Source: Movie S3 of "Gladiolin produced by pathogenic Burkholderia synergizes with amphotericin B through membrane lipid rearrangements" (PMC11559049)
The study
The authors test how gladiolin and AmpB, alone or combined, act on fungi and on model membranes. AmpB binds ergosterol, the main fungal membrane sterol.

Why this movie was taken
It is the AmpB-alone condition (20 µg/mL), to be compared with solvent, gladiolin alone and the combination. No cells are filmed. The sample is a synthetic supported lipid bilayer of POPC:ergosterol (80:20) on mica, about 4.2 nm thick, imaged in buffer by atomic force microscopy (PeakForce mode). There is no fluorescent marker: colour reports height, darker being lower and brighter yellow higher. Black areas in the starting bilayer are places where no bilayer formed. Single panel; tracking lasted about 120 min, but no clock is printed and the exact time of each frame is unsure. Main scans are 5 × 5 µm; magnification changes, with a scale bar of 2 µm in the first frame and 400 nm in the last.

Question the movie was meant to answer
Does the topography of the bilayer change during exposure to AmpB, and if so when, where and how?

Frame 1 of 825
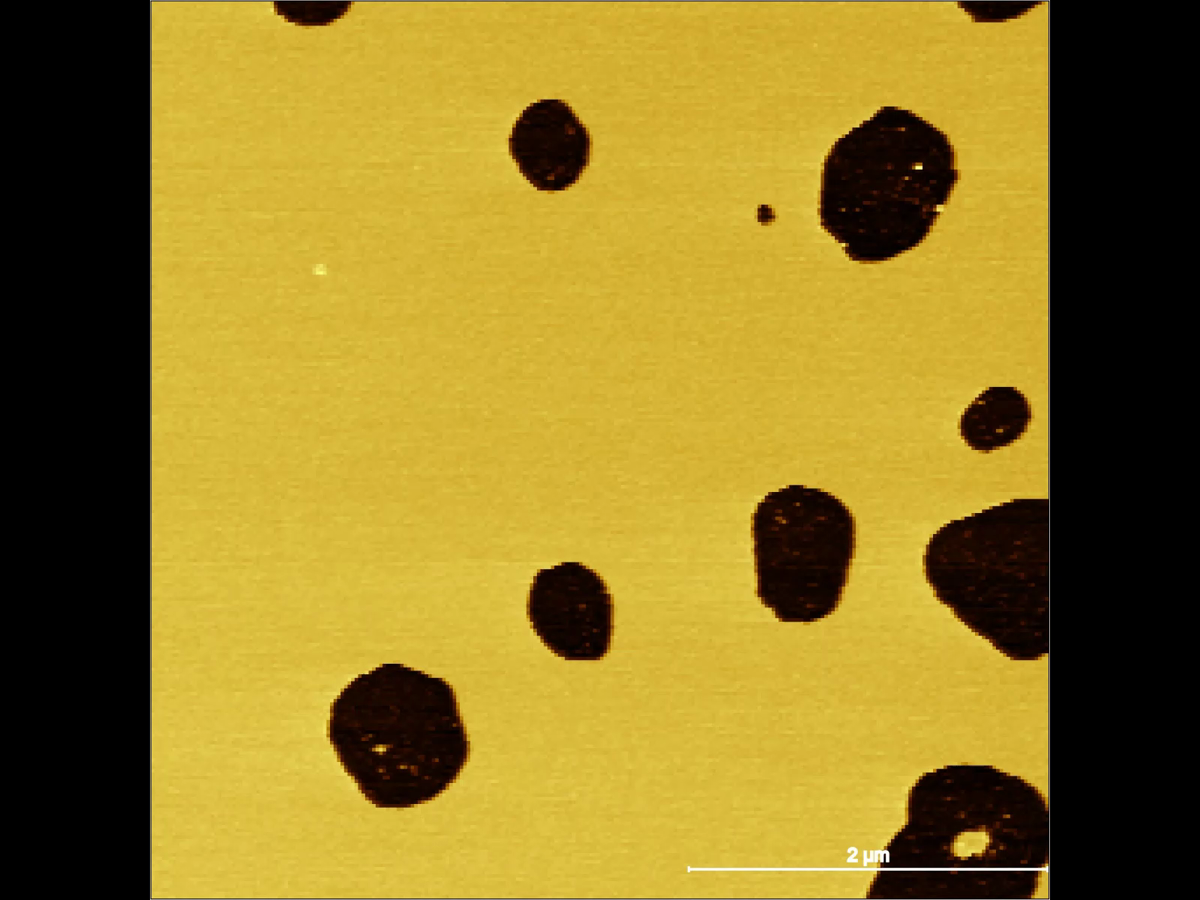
The membrane here is a minimal stand-in for the fungal plasma membrane: two leaflets of POPC, a fluid phospholipid, with one ergosterol per four POPC, resting on mica with probably a thin water layer beneath. Ergosterol's rigid rings order the neighbouring POPC chains while the lipids still diffuse sideways. There are no proteins, cell wall or metabolism, so any change must come from lipids, drug and support.

The experiment probes what AmpB does once it meets ergosterol. Other work supports both ion channels of AmpB and sterol, and drug aggregates on the surface that draw ergosterol out like a sponge. Sterol loss might thin or rearrange the bilayer, while aggregates should stand above it. Single channels, about a nanometre wide, would be too small to see in this scan.

For now the bilayer looks intact and laterally uniform, with no step between thicker and thinner domains, so ergosterol and POPC appear well mixed at this scale. One isolated deposit stands above the sheet. The unfilled gaps reach down to mica and have rounded rims, as expected when line tension shortens a fluid membrane's exposed edge, though this scan is coarse. Small raised specks already dot the bare mica, probably vesicle or lipid remnants. One gap holds a small island, probably an isolated bilayer patch. I see no drug effect yet, and the frame cannot show whether AmpB has already arrived.

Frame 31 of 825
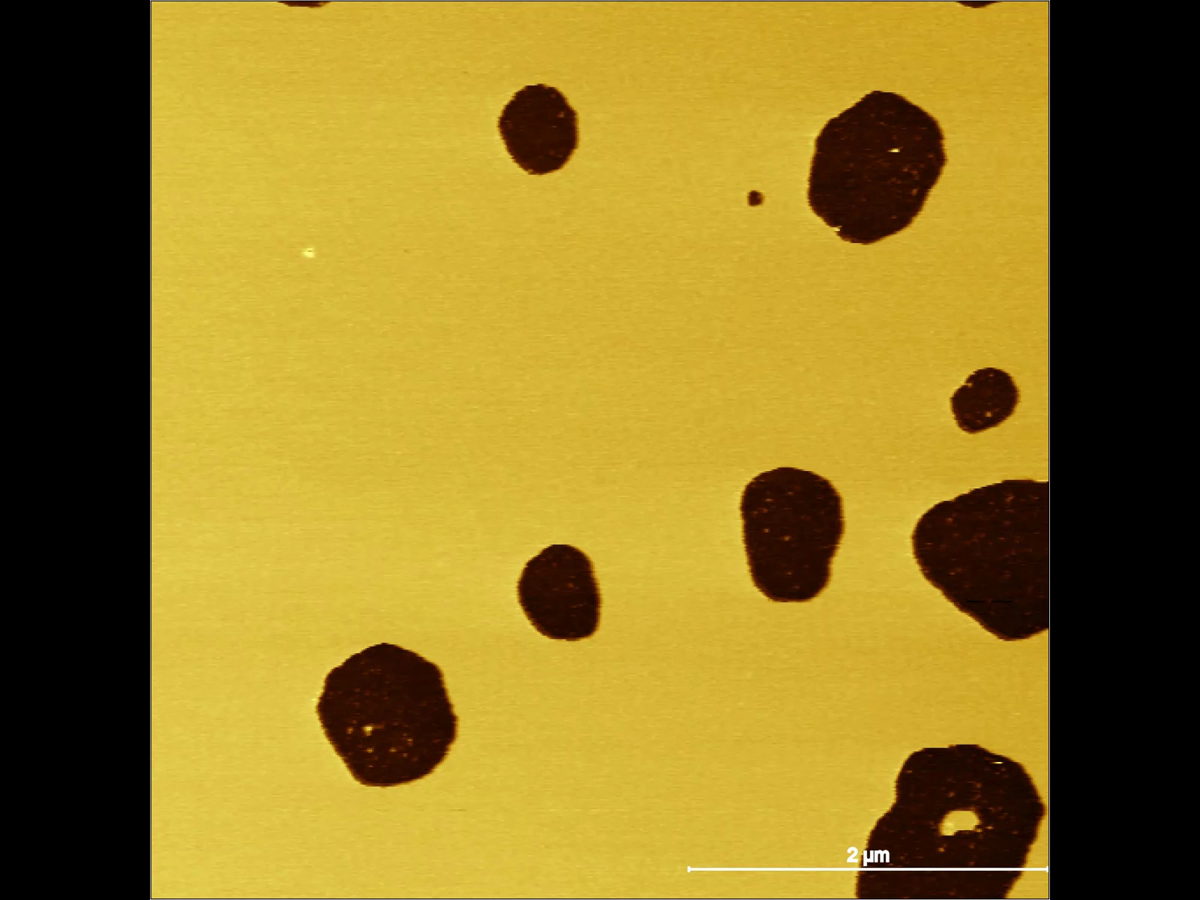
The bilayer is holding steady: over this interval it neither thins in patches nor loses material at its edges. All the gaps shift together by the same small distance, which is stage drift, and each keeps essentially its size. The surface between them remains flat, with no new pits, steps or raised deposits, and the gradual shading across it is a levelling effect rather than thinning.

The persistence of even the tiny pinhole is informative. In a free membrane, line tension would tend to close so small a hole. Here adhesion to mica probably pins the rim, or too little spare lipid is available to fill it. Slight indentations in a few rims, such as the lower side of the central gap, may be minor lipid rearrangement at the edge, but they are near the resolution of the scan.

Any AmpB already present has not visibly reorganised the membrane. Binding to ergosterol or forming nanometre-scale channels could still go undetected.

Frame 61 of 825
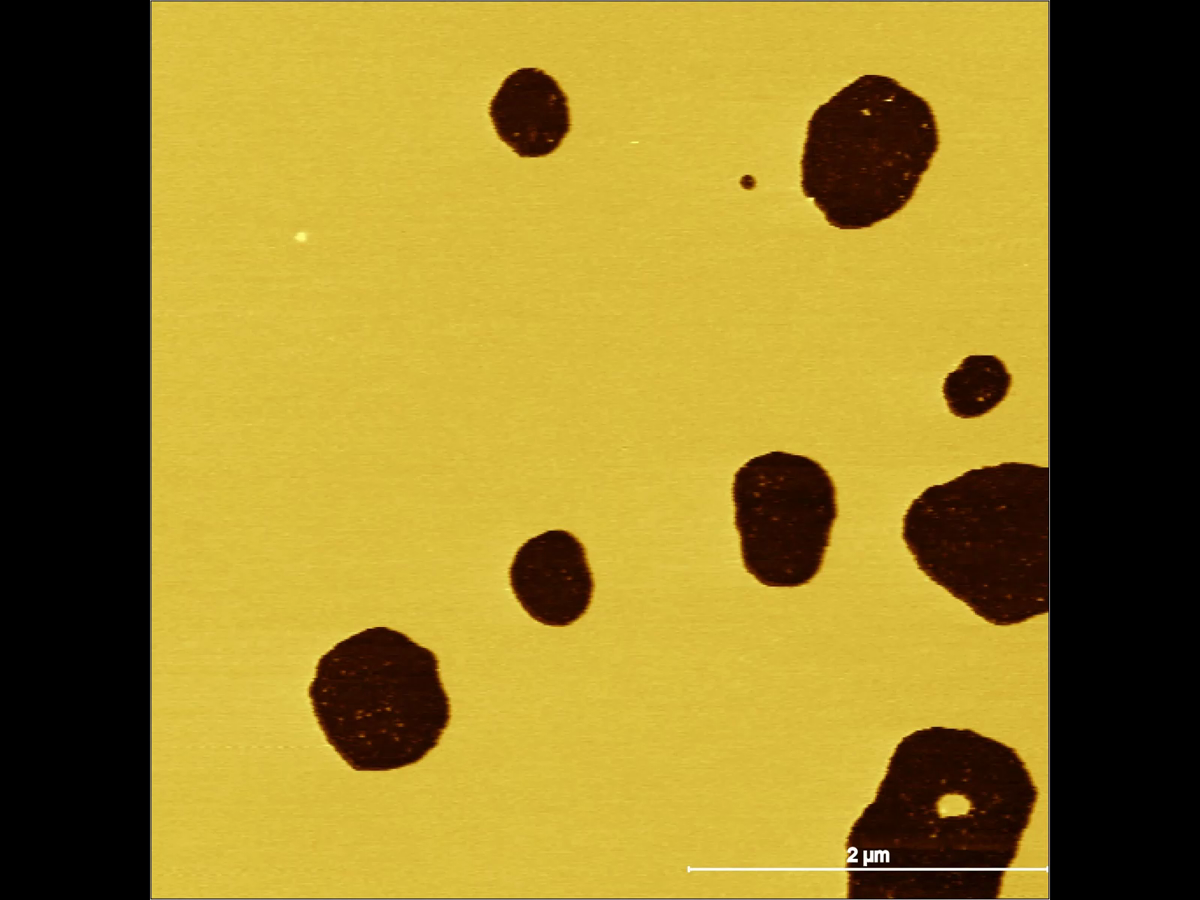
The membrane edges are relaxing slightly while the bilayer as a whole stays intact. The isolated patch inside the lowest gap has lost its ragged, notched outline and become a smoother oval, and the indentation low on the central gap is shallower. Lipids probably diffuse along the edge from sharp bends to flatter stretches, as line tension would drive. The scanning tip could also be nudging loose edge lipid.

Lipid is also moving off or into place slowly. The patch has lost about 15–20% of its area since the first scans, and the smallest gaps have closed in by roughly a tenth, whereas the large gaps are unchanged within a few percent. A bright particle on the mica of the round gap has gone. Such small losses set a background rate of change. The rims are therefore less firmly pinned than I suggested, at least locally, although the pinhole still persists.

The continuous surface shows no thinner domain, new hole or growing deposit, and the lone deposit keeps its place. Edge smoothing needs no drug; in the solvent control of the same study, rims also smooth and gaps shrink early on.

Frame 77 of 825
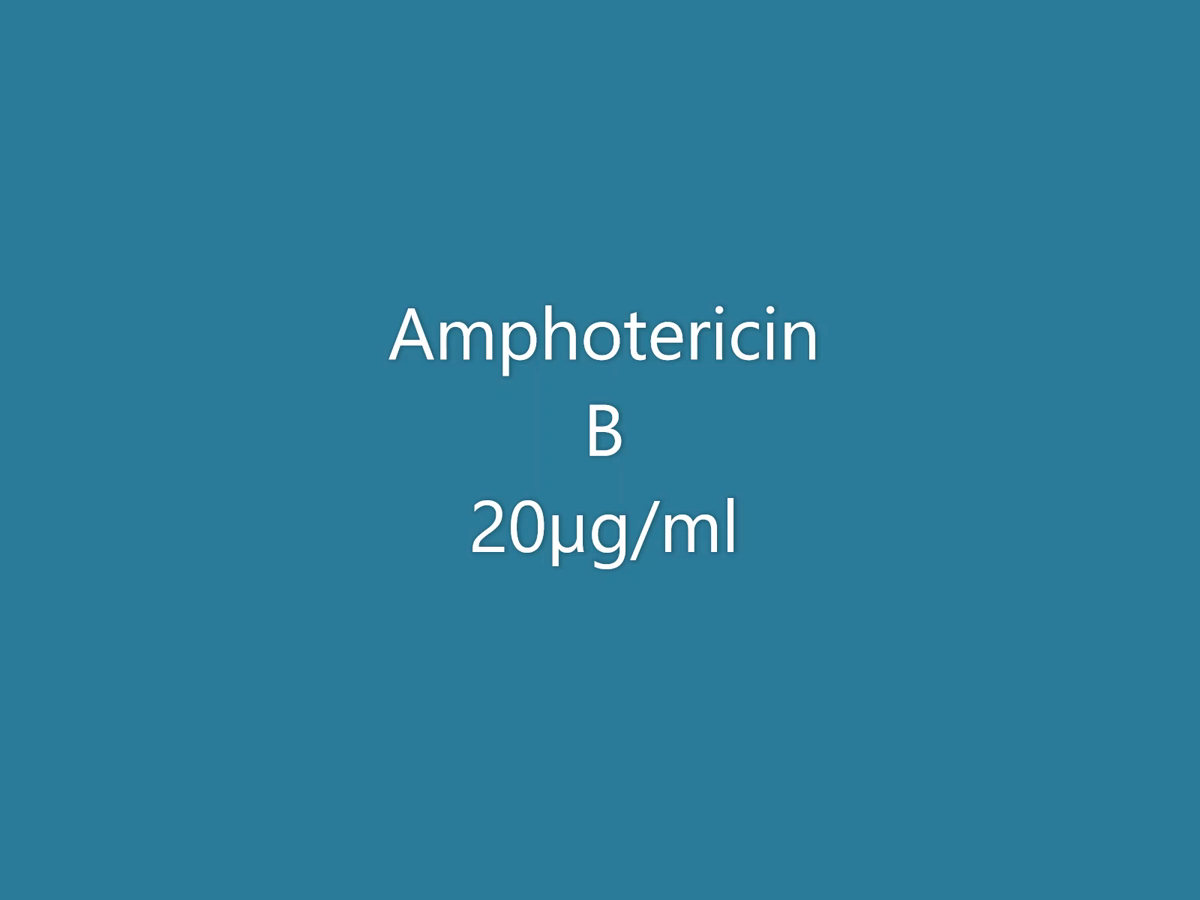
The title card reading "Amphotericin B 20 µg/ml" most likely marks the drug's addition, so the scans so far are probably the bilayer's own baseline. The membrane itself is not shown here, and its last scan before the card was flat, with the same large gaps and the pinhole still open. This corrects my earlier reading: the absence of thinning probably says nothing about AmpB. The edge smoothing, the slow shrinkage of the isolated patch, the specks on mica and the lone deposit on the sheet were probably all there without drug.

At 20 µg/mL, roughly 22 µM, AmpB is well above the critical micelle concentration of about 0.6 µM quoted in other work (PMC7762259). The bilayer would therefore probably meet both monomers and aggregates. They would arrive mainly at the buffer-facing leaflet, with the exposed rims as a second possible entry point. Later changes can now be judged against a uniform starting membrane with slow background drift of its small features, though the solvent control is still needed to separate drug from vehicle.

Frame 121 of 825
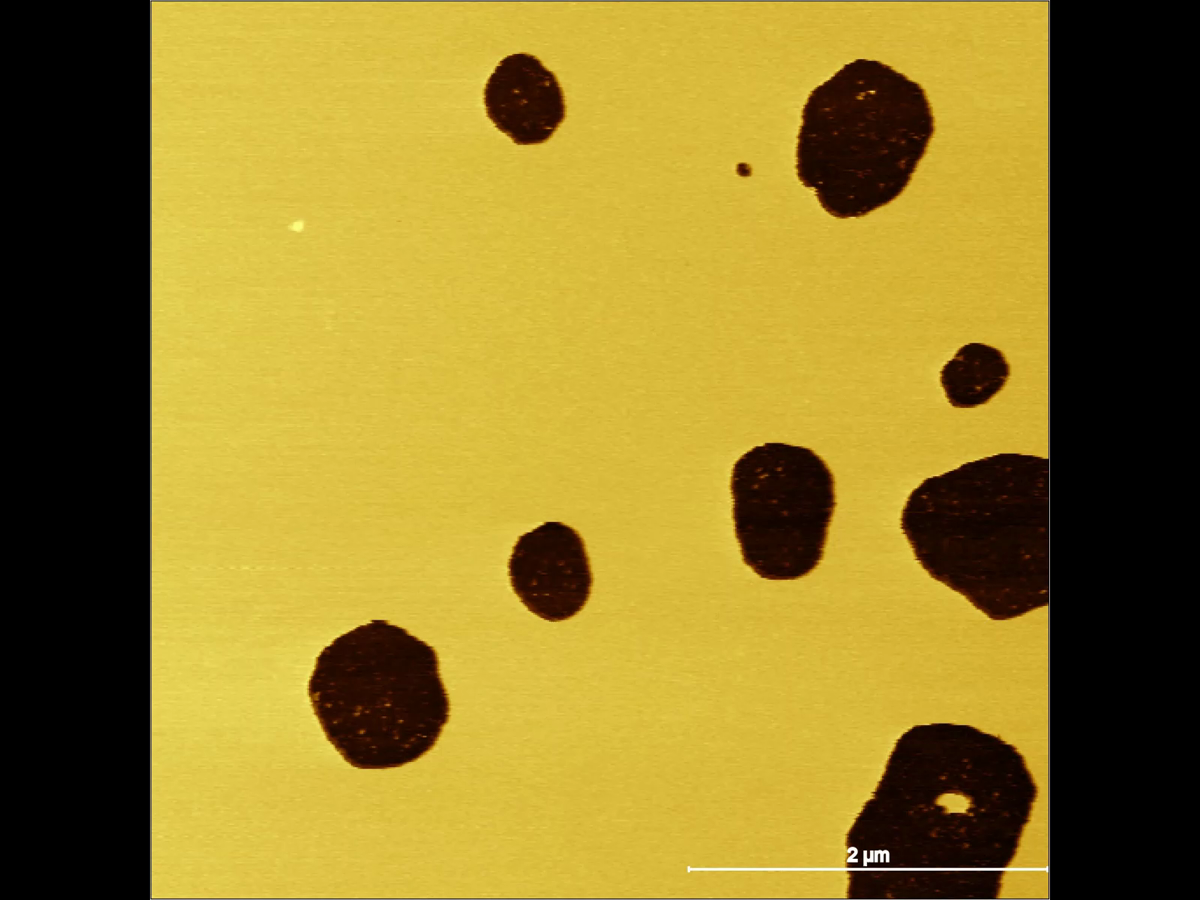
The bilayer keeps its structure in this first scan after the AmpB card: the familiar gaps and even the pinhole remain, the large gaps match their earlier areas within a few percent, and the continuous membrane shows no thinner domain or new hole. If AmpB is inserting or binding ergosterol, it is not yet changing bilayer height at this scale.

Nothing here marks the drug's arrival. The small raised specks on bare mica lie largely where they did before the card and are no more abundant, and the single deposit about 80 nm wide on the sheet is the one present from the first scan. They are therefore probably lipid remnants or contaminants rather than AmpB aggregates. AmpB that stays dissolved, or sits in the bilayer as single molecules, would leave no mark.

The isolated patch in the lowest gap is notched again and has lost about a fifth of its area across the card. It was already shrinking before the drug, and the time hidden by the card is unknown, so this loss cannot be credited to AmpB.

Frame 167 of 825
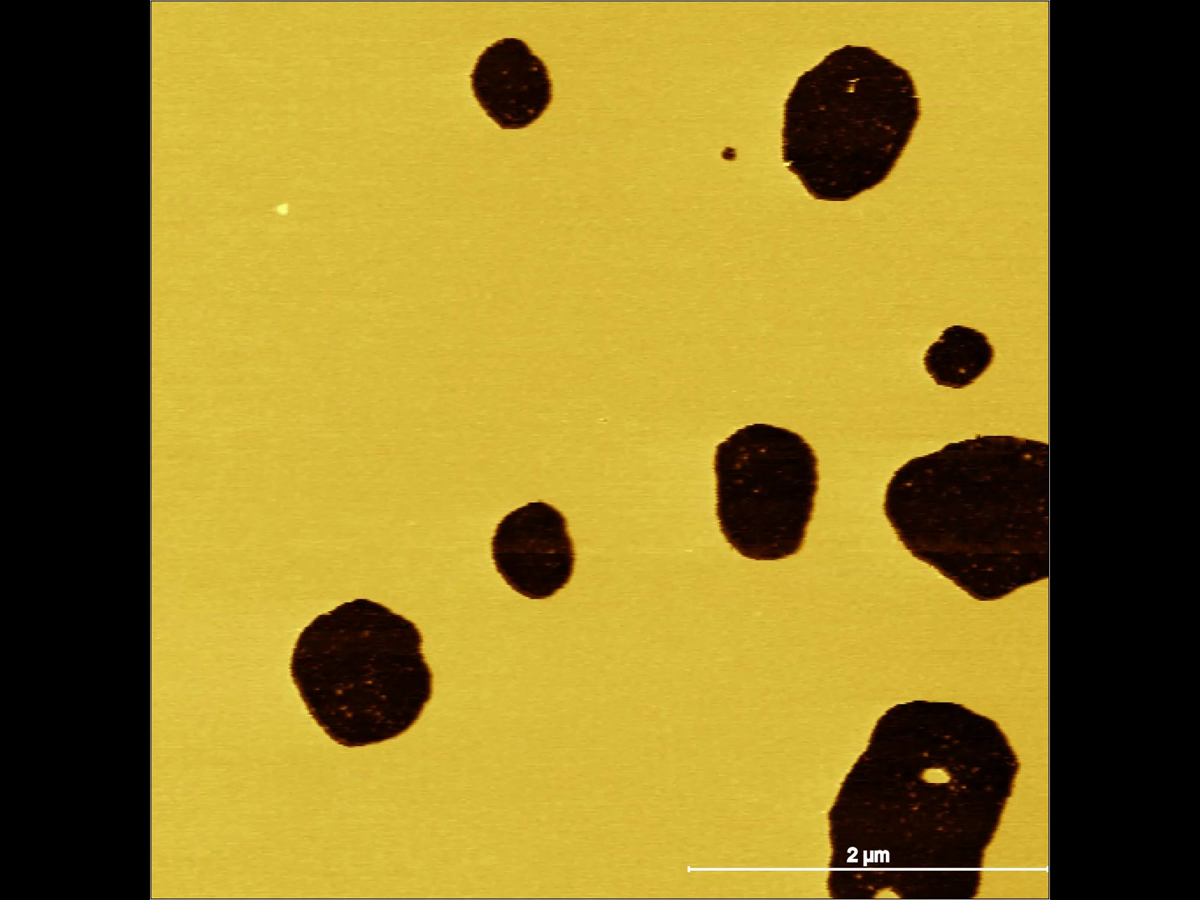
The bilayer is still resisting any visible reorganisation. Its large gaps keep their areas and the pinhole stays open, and the continuous membrane shows no thinner domain, new pit or spreading deposit. If AmpB is withdrawing ergosterol, the loss is too small or too evenly spread to show as a height step. Drug inserted as single molecules or small channels would also be missed.

The lone deposit has neither grown nor wandered: it keeps its place relative to the gaps as the field drifts. A particle riding freely on fluid lipid might diffuse, so this one is probably anchored, perhaps to the mica through a defect. The specks on bare mica do not accumulate, so AmpB is not visibly collecting there.

The isolated patch is the one piece of membrane that is failing. It is a smoother oval again, but has lost about a third of its area over these scans. The loss per scan is close to that measured before the drug card, so it looks like slow dissolution or tip erosion of a small, highly curved edge rather than progressive attack by AmpB. Notches along the large rims simply come and go.

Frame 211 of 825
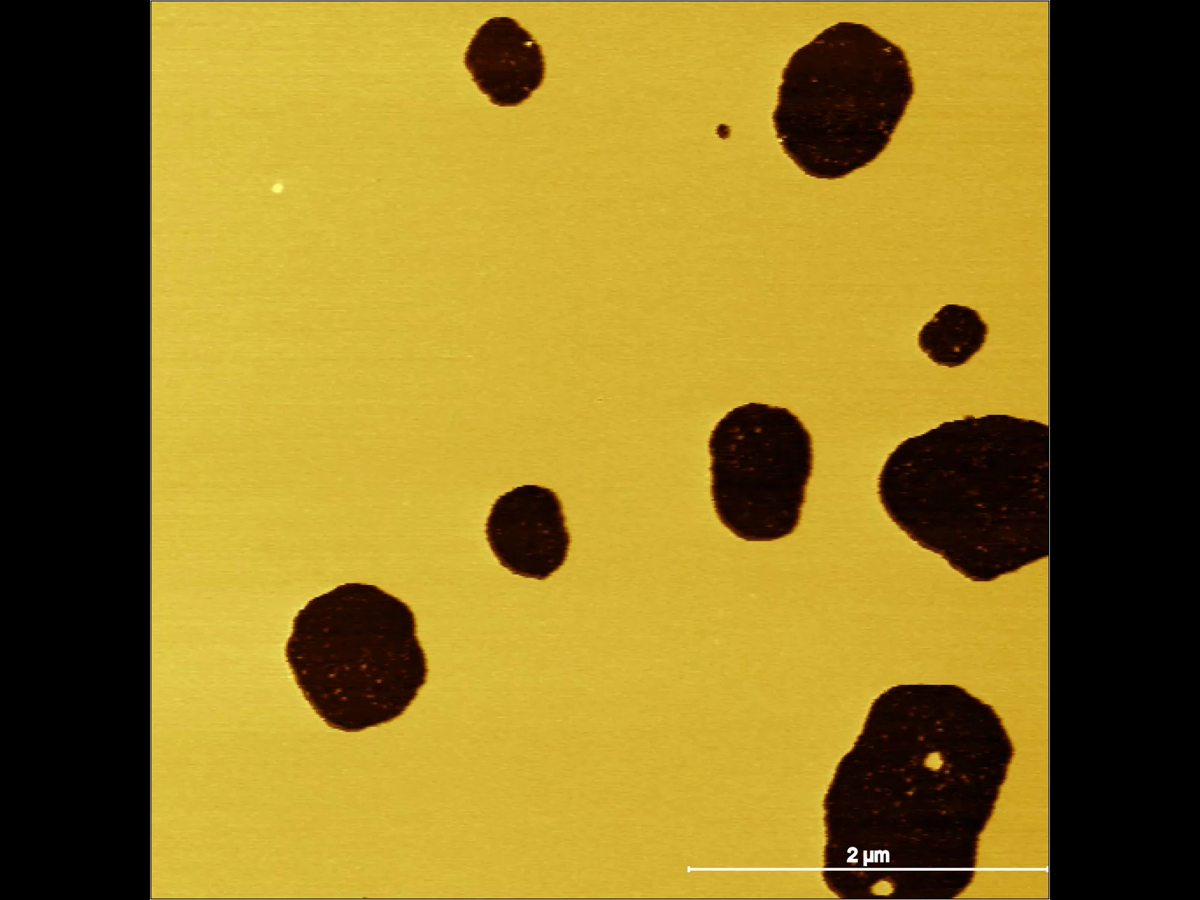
The continuous bilayer still shows no visible response to AmpB. It keeps a uniform height with no new domain or resolved pit, while the large gaps hold their sizes through the drift and the pinhole stays open. The lone deposit also keeps its place without spreading.

What changes is loosely held material inside the gaps. The isolated patch in the lowest gap goes from an oval about 150 nm long to a rounder spot near 90 nm, losing about another third of its area. Line tension alone would round it without much loss of area, so it is shedding lipid, to the tip or to solution. This continues, at about the same loss per scan, a shrinkage that began before the AmpB card, so the drug is not needed to explain it. The large rims, equally exposed, are not retreating. A bright particle on the mica of the gap beside the pinhole also disappears, probably dislodged or swept away.

The other specks on mica do not accumulate, so an extramembranous AmpB layer is not visibly building up here.

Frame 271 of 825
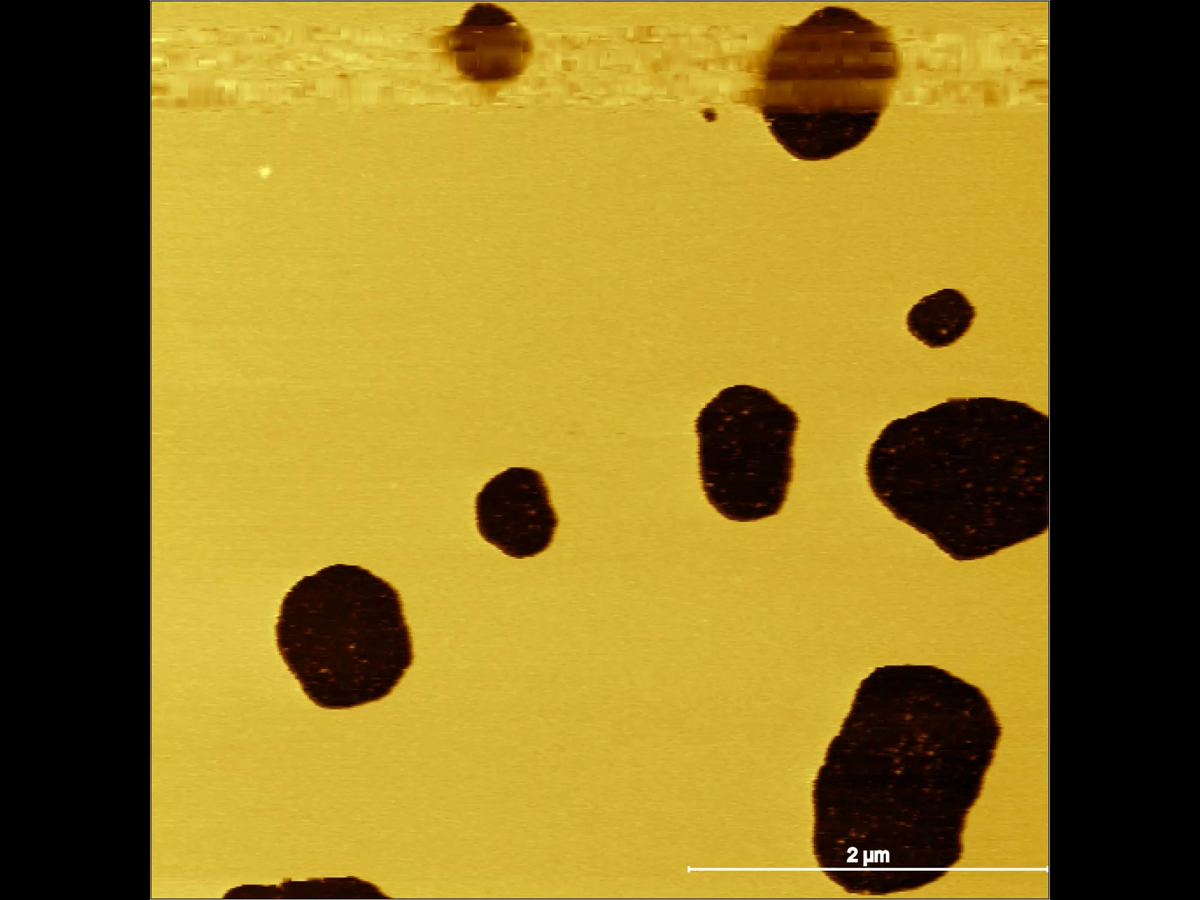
The isolated bilayer patch in the lowest gap keeps losing lipid until it is gone, while the continuous membrane beside it holds. It shrinks over successive scans from about 90 nm to a small spot and then nothing. A second patch near that gap's lower rim also disappears. Gradual loss argues against one sweep of the tip, though scan-by-scan erosion is possible. Small patches have much exposed, curved edge and no reservoir of attached lipid. The loss runs in a nearly straight line from before the AmpB card, so it gives no evidence of drug action, although AmpB could still add to it.

The rims do not retreat; if anything the gaps have become slightly smaller, by a few percent in the large ones, so edge attack is absent. The bilayer surface shows no new pit or thinner domain, and the lone deposit remains. The disturbed band across the upper gaps is probably unstable tip tracking, since the membrane on either side looks normal; it hides any change there. The pinhole beside it is still open, though narrower than at the start.

